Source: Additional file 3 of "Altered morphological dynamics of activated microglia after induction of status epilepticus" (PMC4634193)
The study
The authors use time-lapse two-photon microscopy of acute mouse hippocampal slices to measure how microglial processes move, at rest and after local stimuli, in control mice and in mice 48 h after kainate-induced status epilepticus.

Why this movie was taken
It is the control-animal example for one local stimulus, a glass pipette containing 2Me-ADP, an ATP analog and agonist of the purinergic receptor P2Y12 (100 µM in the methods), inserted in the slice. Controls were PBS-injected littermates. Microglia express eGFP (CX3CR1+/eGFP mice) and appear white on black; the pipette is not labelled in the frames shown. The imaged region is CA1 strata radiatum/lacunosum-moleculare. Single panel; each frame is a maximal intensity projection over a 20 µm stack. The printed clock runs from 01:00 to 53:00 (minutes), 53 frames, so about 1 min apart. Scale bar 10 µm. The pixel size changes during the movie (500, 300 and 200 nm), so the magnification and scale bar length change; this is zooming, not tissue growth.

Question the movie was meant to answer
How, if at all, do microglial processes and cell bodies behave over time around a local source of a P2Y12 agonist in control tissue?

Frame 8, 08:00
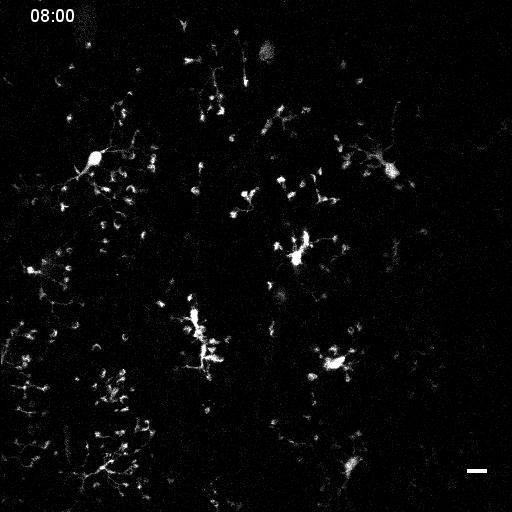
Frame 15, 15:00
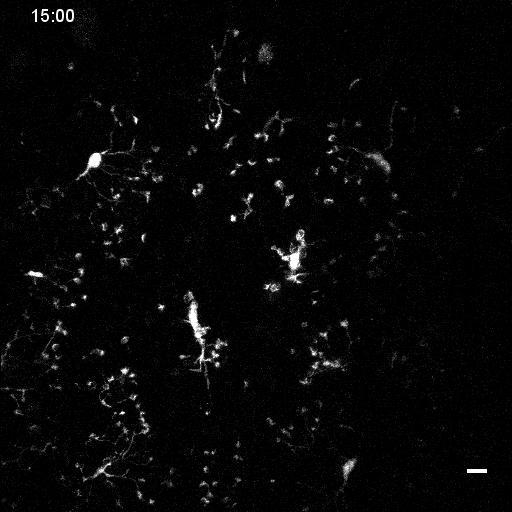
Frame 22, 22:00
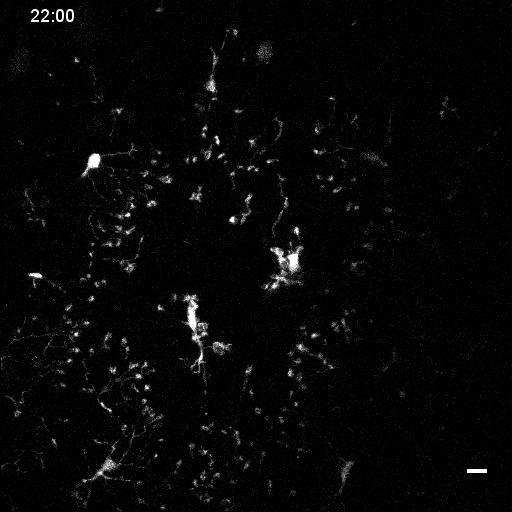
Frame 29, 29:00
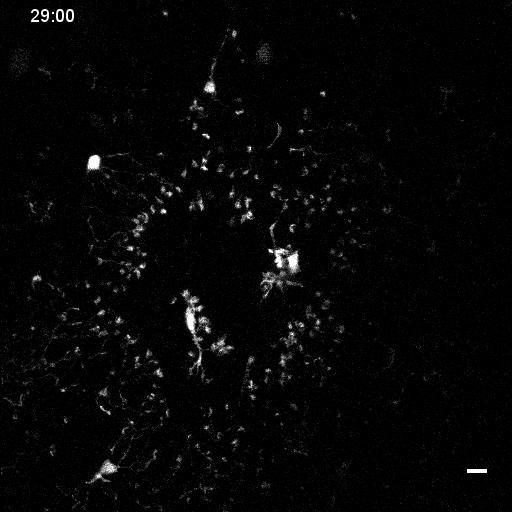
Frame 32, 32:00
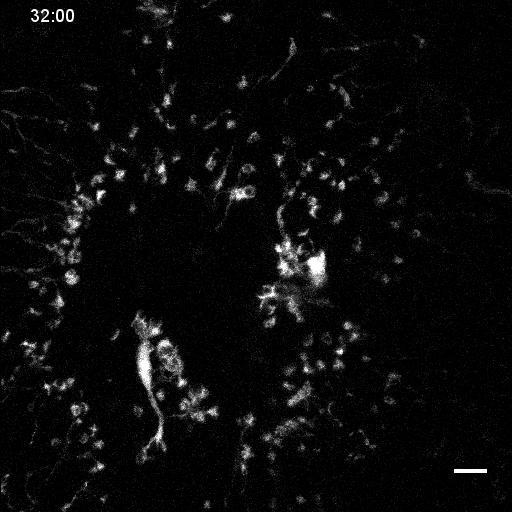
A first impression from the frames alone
The nearest processes do not reach the source first; the ring assembles from outside and holds an empty core for over half an hour. Frames: tips of the two inner cells lie closest to the eventual convergence point yet mainly remodel in place, while tips 60-90 µm out start the inward drift (notes at 15 and 22 min). The centre stays nearly empty until about 45 min, and then tips from all sides close together. A simple 'nearest arrives first' chemotaxis picture would not predict this. Inference: tips may follow a contour of agonist concentration, with a saturating, desensitising or even repellent core, so that the ring tracks a shrinking plume rather than running at its own maximum speed. Alternatively the glass or damaged tissue physically excludes processes from the core. Late advance into the centre shows that any block is not permanent.

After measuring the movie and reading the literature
Nearby microglial processes wait for distant ones
In one brain slice where a pipette releases an ATP-like attractant, microglial tips already near the source mostly stay where they are while tips farther out travel inward, and all then close in together, as the paper's own text and movie caption already say.

What could not be shown comes first. Nothing in these files measures the agonist, so the first reader's explanation (a saturating core or a shrinking plume) is untested. The order of movement was counted in one movie only; the same test in the kainate pipette movie missed motion that is plainly visible (0 of 14 sector-bands).

In the control movie the biology is clear. Between 8 and 31 min, tips 50-75 µm from the source drift inward in 9 of 12 sectors, while signal at 15-35 µm does so in 0 of 9; a synthetic shift was recovered by the same test. Two inner cell bodies bias the near value toward zero, but the inner edges, free of that bias, move only about 1-5 µm. The western crest goes from about 60 µm at 22 min to 14 µm at 52 min, at 1.1-1.6 µm/min. The centre stays dark until about 44 min and fills by 53 min.

Four details go against the strong wording. The core was already empty at frame 1, with a 23 µm radius, so it was not cleared. The centre-right cell creeps in, its edge moving from 18 to 6 µm by 38 min, so near tips are among the first to arrive even though they do not start the movement. A faint process is in the core from about 38 min. One outer sector moves outward.

Laser lesions differ. In the control laser movie near sectors lead, 8 of 9 against 1 of 12 far ones; in the kainate laser movie the order is mixed, 2 of 3 near and 5 of 5 far. By eye the shrinking ring repeats in the kainate pipette movie and in Figure S3.

I favour saturation near the source at about 45%, as inference: simulations elsewhere produce such a delay and then a wave. Coordination between cells, slow remodelling and geometry remain. Permanent exclusion by glass is unlikely because the core fills.

Novelty decides the score. The source paper states that closer processes 'started to move only after the more distal ones had caught up with them', repeats it in this movie's caption, shows it in Figure S3 and its absence after laser in Figure S4. Other opened papers show shrinking clear areas and spherical shields. What remains new is a count on the authors' own movie and an untested mechanism, so the finding is real, already published, and scores low.

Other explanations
1. Coordination between microglia (tip-to-tip signal or relaxed mutual repulsion), about 20%. For: the authors describe coordination across cells, and discuss regulated repulsion in general. Against: no signal measured; a shared chemical contour gives the same picture.
2. Slow reorganisation of the nearest cells, about 15%. For: inner cells retract or thicken old branches and grow bulbous ones; the caption says new proximal processes form but do not yet move. Against: distal cells also reorganise yet advance.
3. Geometry and projection, about 10%. For: 23 µm empty disc at frame 1; z is lost. Against: does not explain 9 of 12 versus 0 of 9 sectors.
4. Physical exclusion by glass or damage, about 5%. For: smooth streaky texture east of centre at 44-50 min fits membrane on a shaft (inferred). Against: core fills, and a faint process is in it early.
5. Repellent or adenosine-like core, about 5%; not separable from saturation. For: south inner edge holds at 30-35 µm to 31 min. Against: no mass retreat.

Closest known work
Nearest: PMC4634193, the source (opened), which states the same observation. What is left as new: only a per-sector count for its own movie and an untested saturation idea.
PMC6916289 (opened): processes converge on a 1 mM ADP pipette in about 15 min and on a laser lesion in about 8 min, scored as a shrinking clear area by sector. Same collapsing front; passages read do not describe proximal tips waiting.
PMC2857828 (opened): ATP puff in spinal slices, 0.8-1.4 µm/min, spherical shield at 20-30 min. Same shield; no order of arrival in passages read.
PMC7066204 (opened): saturating attractant blocks steering, then a delayed wave by breakdown. Same logic; different cells, uniform starting attractant.
PMC8906810 (opened): ADP hypersensitivity impairs directional chemotaxis of cultured human microglia; no ring.
PMC13061319 (not opened, abstract only): macrophages self-generate C5a gradients; different ligand.

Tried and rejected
Stimulus-cleared core: rejected (23 µm empty radius at frame 1). Zoom splices as cause: rejected, motion is continuous within each zoom. Permanent physical exclusion: rejected by closure and the early faint process. Whole-circle averages misled because two inner somata dominate near 30 µm; sectors used. SE crest tracker failed after 44 min (-0.07 µm/min), discarded. Control-laser scale in a check was wrong (bright soma taken for the bar); redone at 0.2 µm/px. KA radial crest is confounded by a branch in the north sector, and KA correlation test detected none of the visible motion, so it is not counted as a negative. Inner-edge value 2 µm in a check is the measurement floor. Correlation test within shorter windows is weaker: at 50-75 µm 5 of 10, 4 of 10 and 6 of 12 sectors; at 15-35 µm 2 of 7, 0 of 8 and 1 of 9.

